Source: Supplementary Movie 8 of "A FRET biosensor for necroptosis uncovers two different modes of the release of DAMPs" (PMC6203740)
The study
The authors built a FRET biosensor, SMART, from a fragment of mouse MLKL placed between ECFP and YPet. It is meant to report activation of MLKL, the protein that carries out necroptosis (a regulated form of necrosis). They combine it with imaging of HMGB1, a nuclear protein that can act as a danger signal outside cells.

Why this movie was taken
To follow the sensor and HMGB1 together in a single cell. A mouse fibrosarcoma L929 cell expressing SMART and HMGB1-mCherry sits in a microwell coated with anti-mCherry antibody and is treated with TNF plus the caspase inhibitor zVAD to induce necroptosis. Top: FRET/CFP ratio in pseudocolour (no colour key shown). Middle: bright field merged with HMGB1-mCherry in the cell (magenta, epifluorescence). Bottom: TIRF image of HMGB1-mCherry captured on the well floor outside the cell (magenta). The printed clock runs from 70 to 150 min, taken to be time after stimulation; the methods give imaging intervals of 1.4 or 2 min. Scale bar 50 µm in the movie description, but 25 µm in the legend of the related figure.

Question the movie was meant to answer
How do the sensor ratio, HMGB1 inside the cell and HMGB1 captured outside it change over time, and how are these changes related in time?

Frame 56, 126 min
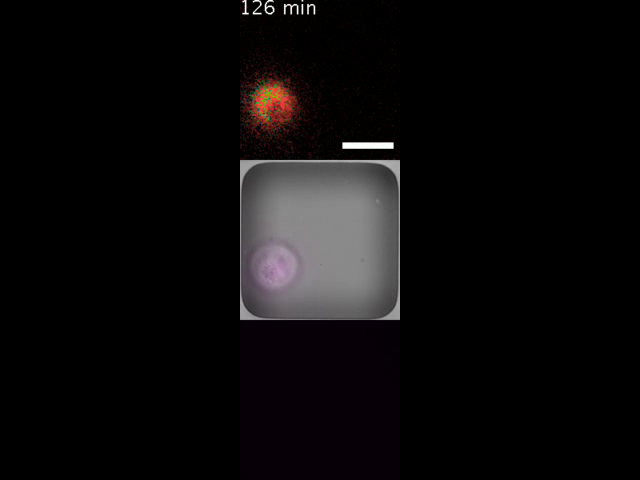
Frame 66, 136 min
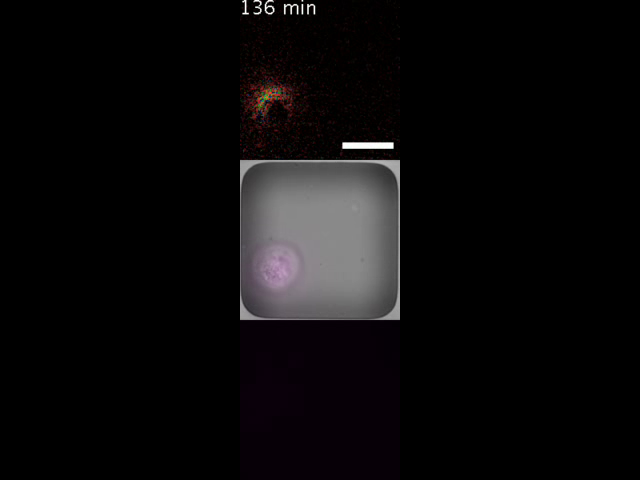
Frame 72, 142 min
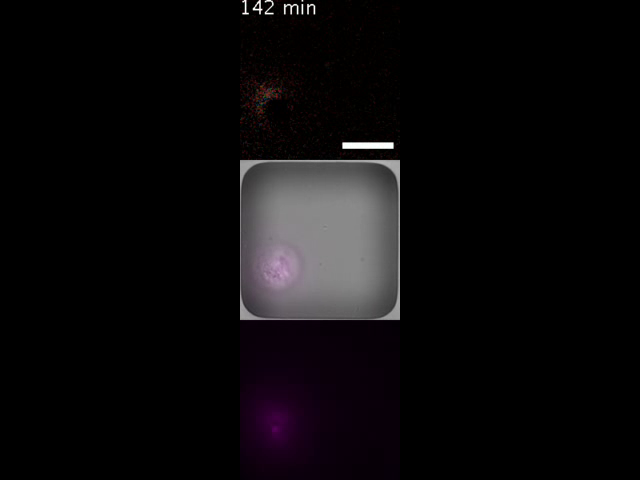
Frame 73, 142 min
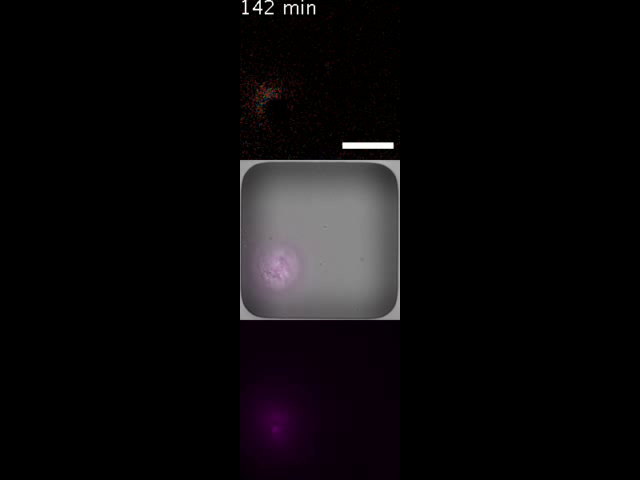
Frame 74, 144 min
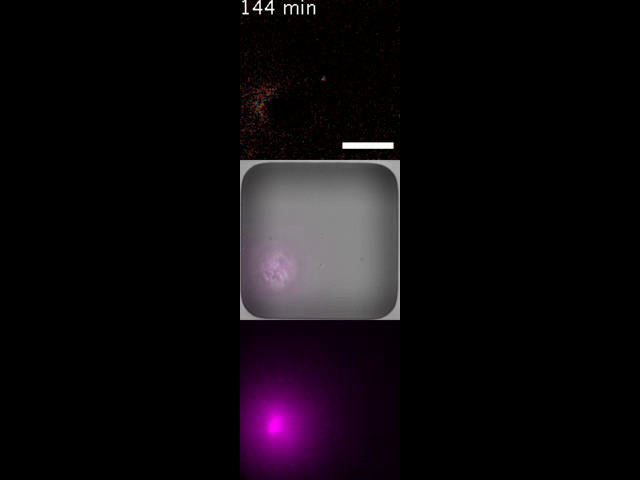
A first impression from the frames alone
Cytosolic SMART is lost several minutes before the smaller HMGB1-mCherry escapes in bulk, suggesting two separate barrier failures. Seen: SMART fades from about 126 min and drops sharply by 136 min. HMGB1-mCherry stays in the cell until captured signal is clear at 142 min and jumps at 144 min, when the smooth rim disappears. Established: SMART carries two fluorescent proteins plus an MLKL fragment, so it should be larger than HMGB1-mCherry, and simple size-selective pores should not pass it first. Inference: a leaky plasma membrane empties the cytosol first, while chromatin or the nuclear envelope holds HMGB1 until a second event, either nuclear failure or gross rupture. The second step would then set the timing of danger-signal release. The notes raise this; it remains the strongest mechanistic lead.

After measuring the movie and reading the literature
Sensor fades before HMGB1 bursts from dying cell
In one dying cell the displayed sensor signal fades several minutes before the danger protein HMGB1 bursts out, but HMGB1 already appears spread beyond the nucleus by then, and the only other movie with both labels shows the opposite order.

The order that the first reader saw holds in one of two cells that carry both labels, and the test that could generalise it went against it. In Movie 8 the cytosolic sensor SMART fades before bulk HMGB1 release; in Movie 7 SMART remains while almost all HMGB1-mCherry vanishes between about 115 and 119 min. Raw channel totals, a dye, a nuclear-envelope marker and size-matched inert proteins were not available, so whether SMART protein left the cell is untested.

What is seen in Movie 8: sensor brightness peaks at 120 min, declines slowly to 134 and falls by more than half by 138, with a small rebound at 140. Magenta inside the cell is steady to 142 min, and capture on the floor becomes obvious at 142 and surges at 144-146. A trace of capture, half a percent of plateau, appears at 136, in the same time point as the sensor drop, but beside the cell and near the compression limit.

The proposed mechanism needs HMGB1 to be held by the nucleus until the burst. Instead, the area holding half the magenta nearly quadruples between 102 and 120 min and covers the cell body before the sensor fades. Movies 9 and 10 likewise show HMGB1 dimming and spreading over the rounded cell before any capture, making three of three microwell cells. Rounding may blur the nucleus, so this is strong but not decisive; in Movie 7 HMGB1 stays nuclear until about 115 min.

Measurements against my own reading deserve equal weight. At 136-140 min the sensor display has lost half or more of its signal, while at most 1.4% of the capture is present and internal magenta is unchanged; one shared leak does not explain that. Movie 7 ends at 120 min, was filmed outside microwells, and its median sensor brightness does fall as the cell swells. In Movie 1 the sensor dims slightly just before dye entry, which fits dimming without leakage as well as an early leak. Bleaching and simple defocus fit the fade poorly.

The paper already reports two barrier failures, nucleus first, citing this cell. Fig. 9a shows the fading sensor, but Fig. 9b plots only the ratio. The authors' later mouse paper suggests sensor release as a cause of ratio decline. What is left as new is the timing of a sensor fade in one cell, cause unknown; raw intensities from the paper's 19 cells would settle it.

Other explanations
1. First reader's model (cytosol empties first, nucleus or chromatin holds HMGB1). For: SMART drop precedes the burst by about 6-8 min in 1 cell; SMART is larger by inference (about 69 versus about 52 kDa; MLKL piece of about 127 residues from primer positions 675-1056). Against: magenta already spread by 120 min; Movie 7 reversed (0 of 1). A chromatin-bound residue is not excluded at this blur. About 10-15%.
2. SMART leaks first although HMGB1 is already outside the nucleus, HMGB1 being held by binding. For: the 136-140 min gap. Against: Movie 7; one cell. About 20%.
3. SMART dims without leaving the cell (pH, ions, proteolysis, swelling). For: in Movie 1 SMART falls 81.8 to 74.8 at 122-124 min while SYTOX is still at baseline (0.30 to 0.19), dye rising only at 125-127 (1.25, 6.1); in Movie 4, by eye, the sensor shrinks to patches well before dye entry. Against: no channel-level data. About 20%.
4. Defocus alone. Against: mCherry profile and bright field steady 120-140 min. Not excluded for the rounding phase before 120. About 5%.
5. Bleaching. Against: no decline 70-120 min under repeated exposure. About 2%.

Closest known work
PMC6203740 (source, opened): nearest. Same cell; reports two barrier failures, nucleus first then plasma membrane. Left as new: only the displayed SMART fade ahead of the HMGB1 burst, visible in Fig. 9a but not measured there.
PMC9722793 (SMART mouse, passages opened): ratio abruptly declines, and the authors say this 'could have been due to the release of the SMART biosensor' through ruptured membrane. Same idea of sensor escape; in the passages read, no comparison with HMGB1 timing in the same cell.
PMC6551708 (authors' commentary, opened): nuclear permeabilisation starts earlier than that of the plasma membrane.
PMC10987646 (NINJ1 in ferroptosis, passages opened): staged plasma membrane failure, smaller proteins released without NINJ1, HMGB1 release needs NINJ1; a different death type.
PMC7305196, PMC10657445: search abstracts only, not opened.

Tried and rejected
Bleaching and pure defocus as full explanations of the fade. Nuclear retention of most HMGB1 until 142 min, with the reservation that rounding blurs the nucleus. A negative-display artefact for the black hole in the late SMART panel: near-zero fraction is 0.70 core versus 0.68 far at 142 and 0.80 versus 0.73 at 150, so close to background, but 0.71 versus 0.57-0.62 at 144-146, slightly darker than background and unexplained. The 136 min TRIF-panel trace as a firm start of release: real against baseline, but off the cell and near codec limits. Movie 4 (CCCP) viewed by eye only.

